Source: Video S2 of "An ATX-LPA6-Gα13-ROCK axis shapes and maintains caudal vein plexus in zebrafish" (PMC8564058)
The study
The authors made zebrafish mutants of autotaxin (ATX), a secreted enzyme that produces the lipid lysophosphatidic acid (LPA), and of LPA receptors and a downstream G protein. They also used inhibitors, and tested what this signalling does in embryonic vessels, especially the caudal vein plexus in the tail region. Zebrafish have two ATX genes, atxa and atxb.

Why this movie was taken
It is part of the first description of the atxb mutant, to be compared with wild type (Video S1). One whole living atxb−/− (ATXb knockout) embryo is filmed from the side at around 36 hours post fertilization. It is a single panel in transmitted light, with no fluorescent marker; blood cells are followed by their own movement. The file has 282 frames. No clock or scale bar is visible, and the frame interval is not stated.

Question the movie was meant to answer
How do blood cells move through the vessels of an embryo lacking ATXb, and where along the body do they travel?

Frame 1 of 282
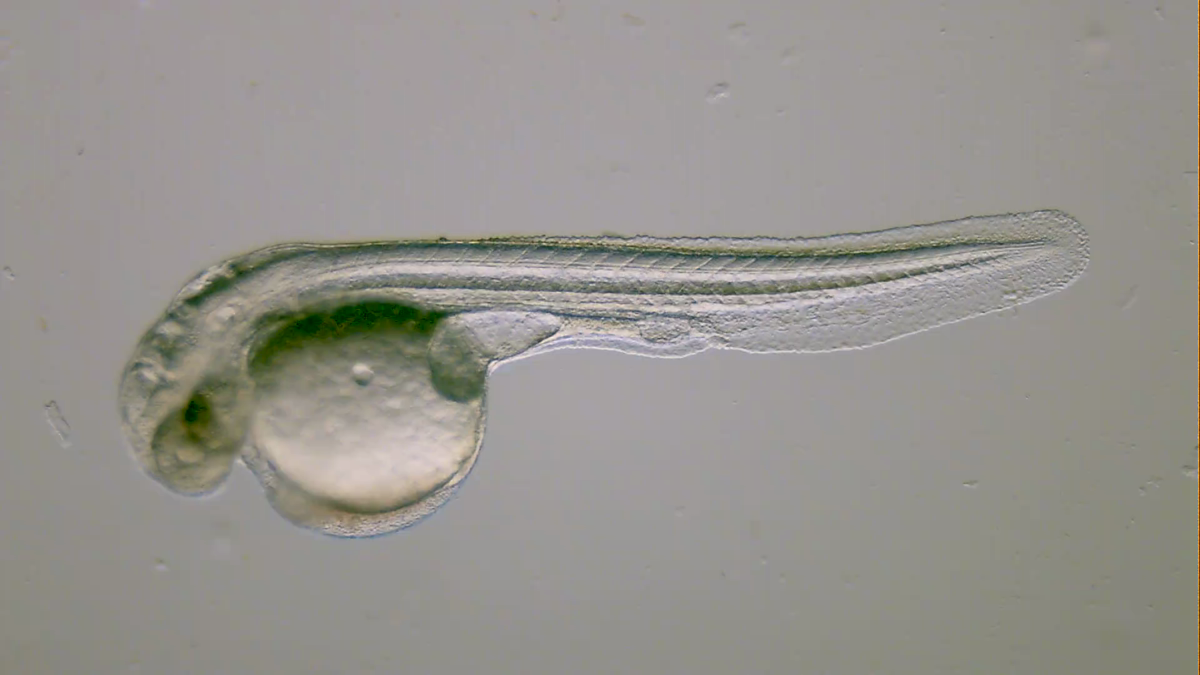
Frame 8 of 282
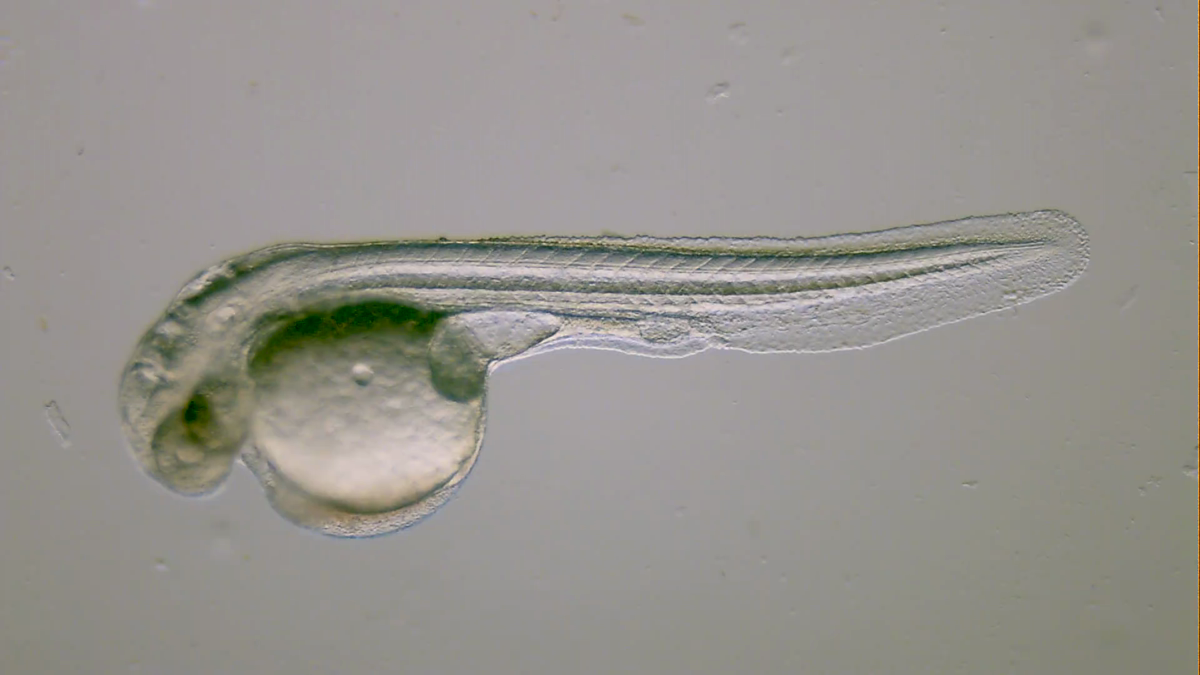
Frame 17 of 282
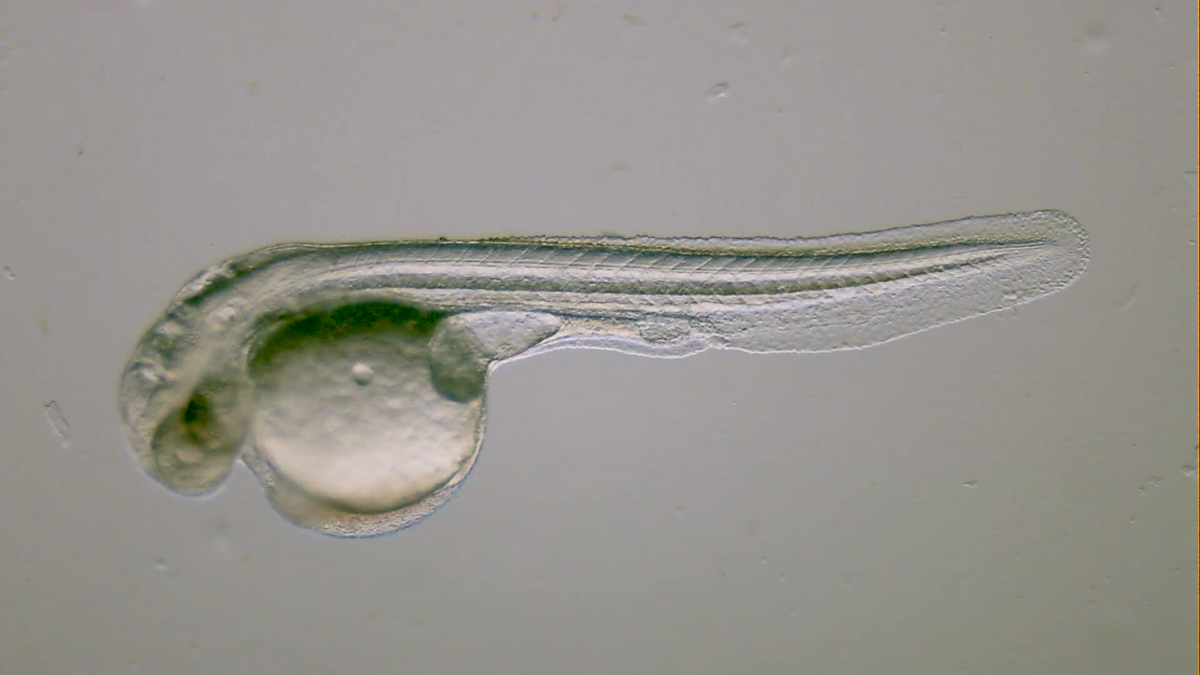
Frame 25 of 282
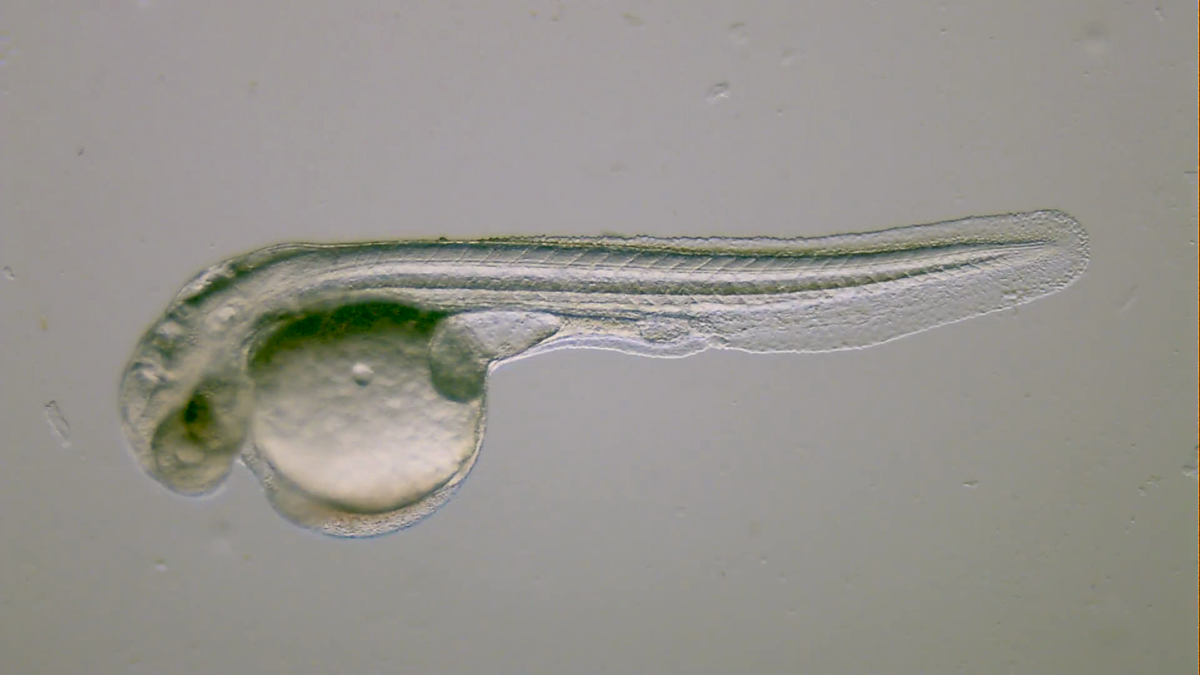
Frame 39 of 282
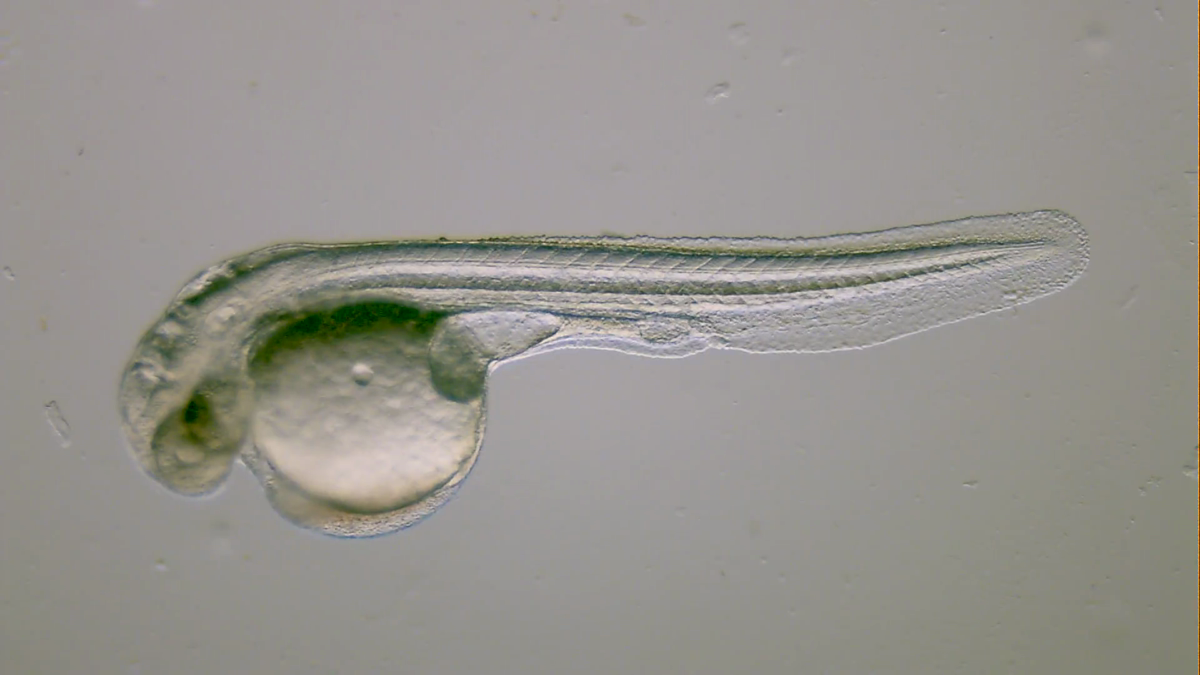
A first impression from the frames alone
Probable red cells lie almost at rest before the heart while the trunk circulates. Frames: a thick tinted granular band keeps its outline and grain positions throughout; the notes report beat-locked rocking and net creep below one grain's width. The companion reportedly has only a thin untinted layer. Inference: cells are sequestered at the venous inflow, lowering the number in circulation. Weak filling, a misshapen common cardinal vein or cell adhesion could each do this. Rocking without clearance suggests near-reversible to-and-fro pressure, not net transport.

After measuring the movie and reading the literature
Blood pool before the heart barely moves
In one zebrafish embryo presumed to lack autotaxin-b, a thick, faintly reddish layer of probable blood cells under the yolk rocks at about the heartbeat period but hardly moves forward; two wild-type embryos recovering from a heart-slowing drug have similar but faster-moving pools, so the pool does not by itself point to the gene.

What cannot be tested here comes first: there is no red-cell or vessel marker, no cell count, and only one presumed atxb mutant. Identity and cause therefore stay inferences.

In that embryo a thick layer of small grains lines the ventral yolk, on the path of blood returning to the heart. The first reader described it well. The grain pattern still matches in place after about 230 frames (r about 0.8 in 3 of 3 blocks), and 4 of 4 windows creep less than 1.3 pixels along the body axis in about 280 frames, toward the heart. The two heart-side windows rock by half a pixel; the rearmost rocks no more than the yolk. Imposed drifts were recovered within about 15%. Compression keyframes fall every 15 frames, but the rocking fits 14.70 frames, spans several frames and shares its harmonic with the heart region. I take it to be the heartbeat, although the direct correlation is weak (0.28).

The companion has only a thin layer. Two wild-type embryos filmed after a heart-slowing drug was removed hold thick ruddy pools at the same site, 2 of 2, one with vehicle only. A pool therefore does not require loss of autotaxin. Those pools creep 4-17 pixels toward the heart in 5 of 6 windows, so the present one is stiller.

Several measurements cut against a simple story. The drug-washout embryo with the slowest beat has the fastest creep, and it is the one given the autotaxin inhibitor. The companion's thin layer also crept less than a pixel in its 65 frames while its trunk flowed briskly, so slow creep of the visible margin need not mean blocked transport. Mean tint is faint, 3.4% against 2.2% in the companion. The embryo is also misshapen: its yolk extension is short and pinched, unlike 3 of 3 others, and its beat is slower if frame rates match.

The paper reports slow venous flow and early return of blood, with unchanged heart rate at 25-29 hpf; the passages and figures I opened (Figures 1, 7, S2-S3; S4 as text) do not describe this pool. Venous stasis with poor circulation is known, nearest in heg1 mutants.

Seen: a nearly still, rocking layer in one embryo. Untested: that it is blood, that it lowers circulating cell number, and that autotaxin matters. Most likely it is low-flow pooling, with dysmorphology or delay the main rival.

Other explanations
1. ATX-specific inflow defect or adhesive cells, about 10%. For: presumed mutant; stiller than both BDM pools; ATX loss fuses caudal veins. Against: a pool exists without ATX loss; the ATX-inhibited mmc23 pool moves faster than its control (1 embryo each); no view of the inflow vein wall.
2. Dysmorphology or delay of this embryo, about 20%. For: short pinched yolk extension with a separate dark lobe, absent in 3 of 3 other whole embryos; beat period 14.7 frames against 10.8-11.8 in the companion, if frame rates match, which is unknown. Against: only that the supplement reports unchanged heart rate at 25-29 hpf (7 heterozygotes, 5 mutants), which does not concern this embryo.
3. Still surface layer over moving blood, about 6%. For: point (c) above; the view is a side margin and deeper cells are out of focus. Against: no stream resolved.
4. Not blood (hatching gland, skin, yolk granules), about 5%. For: weak mean tint; rear window rocks no more than the yolk. Against: heart-side rocking relative to yolk; likeness to the ruddy pools of mmc22/23.
5. Compression freezing real flow, about 1%. Against: sub-pixel rocking and trunk cells survive in the same file.

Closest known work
Nearest opened: PMC7696531 (passages): heg1 mutants with poor circulation and blood congested in heart and posterior cardinal/tail veins. Same: venous stasis with weak flow. Differs: other vessels, 48-96 hpf, other gene.
PMC3197495 (passages): beta-lapachone embryos with lowered output; dying erythrocytes in the yolk near the heart, probably common cardinal vein; controls also have erythrocytes in that vein at 30 and 48 hpf. Same site; differs: toxic cause, no measure of stasis.
PMC6033906 (passages): posterior cardinal vein in Yap/Taz mutants; no inflow pool found.
PMC9231182 (abstract excerpt only, a check, not opened): slower flow and 'deposition at yolk sac', nature unknown.
PMC8564058 (source, passages): slow flow; pool not described.
Left as new: a measured near-still, beat-period-rocking pool at the yolk inflow in one presumed atxb mutant. No print account in checks, which search open titles and abstracts only.

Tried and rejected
Keyframes (period 15) as sole source of the rocking: judged unlikely, fitted 14.70 with multi-frame pulses, though keyframes inflate speeds. Whole-embryo drift: rejected, somites 0.02 px. Heart brightness for phase: too poor. Automated trunk speed: returned the lower search bound for main, so no speed is claimed. Mean colour as proof of haemoglobin: too weak.

